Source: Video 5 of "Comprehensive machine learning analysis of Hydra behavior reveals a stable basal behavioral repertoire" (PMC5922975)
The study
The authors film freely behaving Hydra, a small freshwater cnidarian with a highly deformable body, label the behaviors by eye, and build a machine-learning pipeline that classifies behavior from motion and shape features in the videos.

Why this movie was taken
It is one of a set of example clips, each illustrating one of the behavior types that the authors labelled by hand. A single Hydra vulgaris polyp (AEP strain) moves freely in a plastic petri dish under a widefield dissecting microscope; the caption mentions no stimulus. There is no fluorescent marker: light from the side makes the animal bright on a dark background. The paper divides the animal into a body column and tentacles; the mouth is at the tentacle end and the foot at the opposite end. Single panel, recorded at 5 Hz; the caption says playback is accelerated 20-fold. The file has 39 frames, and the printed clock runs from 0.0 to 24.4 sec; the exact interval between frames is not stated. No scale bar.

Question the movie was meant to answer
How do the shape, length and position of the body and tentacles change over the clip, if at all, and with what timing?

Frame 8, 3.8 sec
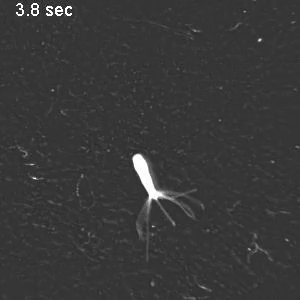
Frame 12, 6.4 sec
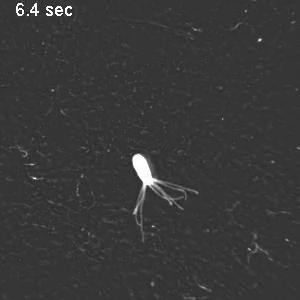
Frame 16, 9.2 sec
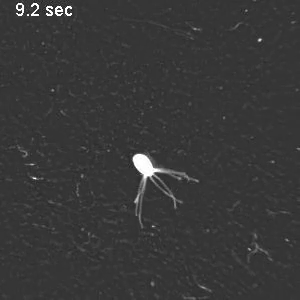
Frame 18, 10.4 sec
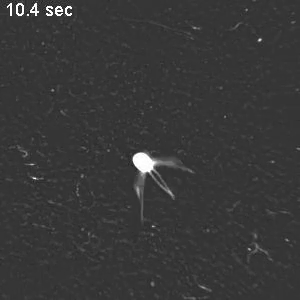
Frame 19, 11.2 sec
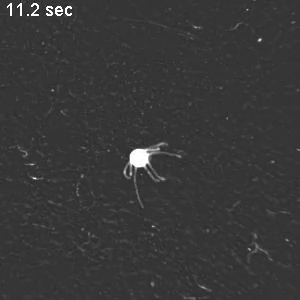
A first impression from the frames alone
The tentacles join in more with each pulse as the column has less shortening left. Seen: in the first step (frames 7-9) the column shortens strongly while the longest tentacle keeps almost all its length. Around the second step (17-19) the column shortens first, and clear tentacle shortening appears only in the following frame. By frame 27 the middle pair and the longest tentacle have shortened sharply, and between 35 and 36 the longest collapses. The same kind of abrupt step therefore produces almost no tentacle response early and a strong one late. Established: facilitation, in which repeated pulses spread further than the first, is a classic property of cnidarian conduction. The notes treat the delay as late or weak recruitment. Inference: the signal crossing from column to tentacles may need several pulses to build up, so the tentacle base acts as a gate. Alternatives are separate tentacle pulses, a lower fluid pressure or stiffness load late in the burst, or slow muscle with a long activation delay.

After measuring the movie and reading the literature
Hydra's tentacles shorten late in a contraction burst
In one filmed contraction burst, the first jerk shortened a Hydra's body while its longest tentacle kept its full length, and later jerks shortened that tentacle sharply, although another tentacle responded at once and more than half of the longest tentacle's loss was gradual.

What cannot be tested comes first: these are bright-field films, so whether nerves, muscle or drag cause the effect is open. No calcium, electrical or stimulation data exist for these animals here.

A Hydra contraction burst draws the body into a ball in jerks. The first reader proposed that tentacles join in more with each jerk. I measured the body axis and traced tentacles from tip to body edge in this one burst.

In the first jerk the body lost 29% and the longest tentacle nothing. In the next three the longest tentacle lost 19, 22 and 62%. Several measurements narrow the claim. A middle tentacle lost 15% in the first jerk, mostly at its first frame. The longest tentacle lost 0, 10, 6 and 10 pixels, so after the first jerk the loss does not grow; the percentages rise because the tentacle is already short. More than half of its loss was gradual. The delay claimed at the second jerk is not shown: tentacles were 5-13% shorter in the same blurred frame as the body. Late values suffer from a saturated ball hiding tentacle bases.

In the paper's montages of initial and later contractions I traced panels with visible events. In six first contractions, nine usable tentacle traces lost 7-35% (median 11%); in five later events, nine lost 16-79% (median 44%). A sixth later event failed to trace. In both panels holding a first and a second event, the second shortened the tentacles more. Two of six first contractions are exceptions, each with a tentacle losing 29-35%. The panels were chosen by eye, may share an animal, and four other traces failed, so I give no statistics. Video 7 points the other way: tentacles stay long on a balled body.

The source paper already separates initial from later contractions; the passages and Figures 1 and 4 do not describe tentacles. The nearest paper I opened shows the foot's neurons firing before the body's at burst onset. Tentacle contractions are known as separate events. What may be new is only the tentacle-by-tentacle account, and older papers I could not read may hold it.

Seen: a first-versus-later contrast in one burst and in most of a few chosen clips. Untested: a gate at the tentacle base. Separate tentacle pulses and drag on the trailing tentacles fit at least as well. Recording muscle calcium in column and tentacles together, comparing first and second pulses at matched body length, would decide.

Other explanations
1. Separate tentacle pulses late in the burst, about 35%. For: Video 19 (4,1), tentacles -62 and -63% with body +9%; Video 5 step 4, longest -62% with almost no body-axis change. Tentacle pulses are named in PMC8144215 and tentacle contractions are analysed apart from bursts in PMC8324302. Against: Video 5 steps 1-2 coincide with column steps. Untestable at steps 3-4, because a contracted column cannot show its own pulse.
2. Mechanics, about 25%: as the head is pulled back, drag may hold trailing tentacles stretched or sweep and loop them (left pair, frames 8-9). For: the longest tentacle changes least in step 1. Against: right and middle tentacles differ (5 and 15%) under similar motion. No force was measured.
3. Facilitation at a gate (the reader's reading), about 20%. For: first event weak, second strong in 2 of 2 panels and in Video 5. Against: pixels lost do not grow after step 1; the middle tentacle responds at once; exceptions in 2 of 6 first contractions.
4. Projection and hidden bases, about 10% as the main cause: a real concern from frame 19 on. Against: collapse is also seen in Video 19 panels with bases at the body edge.
5. Slow muscle or tonic shortening, about 10% as main cause: contributes 55% of the longest tentacle's loss but does not explain abrupt losses at 19, 27, 36.
Separately, a display artefact is unlikely (about 2%): debris is fixed and no frames repeat.

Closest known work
Nearest opened: PMC8144215 (passages). At burst onset the foot neuron circuit fires its first spike while the body circuit is mostly silent; afterwards they fire together. Same: regions are not all recruited by the first pulse. Differs: foot versus body, neurons, not tentacle length. Left as new: only tentacle-by-tentacle lengths across the pulses of one burst, with a first-versus-later contrast in a few further clips.
PMC5922975 (source, passages): separates initial from later contractions; tentacle difference not described in the passages read.
PMC8324302 (passages): whole-body muscle activity in contraction bursts, and separate lower-amplitude activity during tentacle contractions. Same: two event types. Differs: no pulse-by-pulse tentacle measure in passages read.
PMC10942621 (passages): contraction-burst circuit tied to rapid column contraction; no tentacle timing found.
PMC7452734 (opened): my search words returned only its reference list.
Older facilitation and tentacle-pulse papers (e.g. Rushforth and Burke 1971, seen only as a reference) could not be read and may already contain this.

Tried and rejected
Tentacle pixel and skeleton counts: not used, because crossings and blur make them jump (202->120->188 over frames 7-9).
Failed montage traces, excluded but listed: Video 18 first contractions (3,3) lower +27%, (3,4) right +13%, (0,2) lower +59%; second event (0,2) lower -98%; Video 19 (2,5) -2%, although the picture shows a collapse. Excluding them was a judgement made after seeing the pictures. If (2,5) is taken at face value, it counts against the claim (5 of 6 later events).
Column-then-tentacle delay at step 2: rejected as unresolved.
Video 11: shares the dish debris of Video 5 (Y-shaped mark), so probably the same dish, and cannot be counted as an independent preparation.

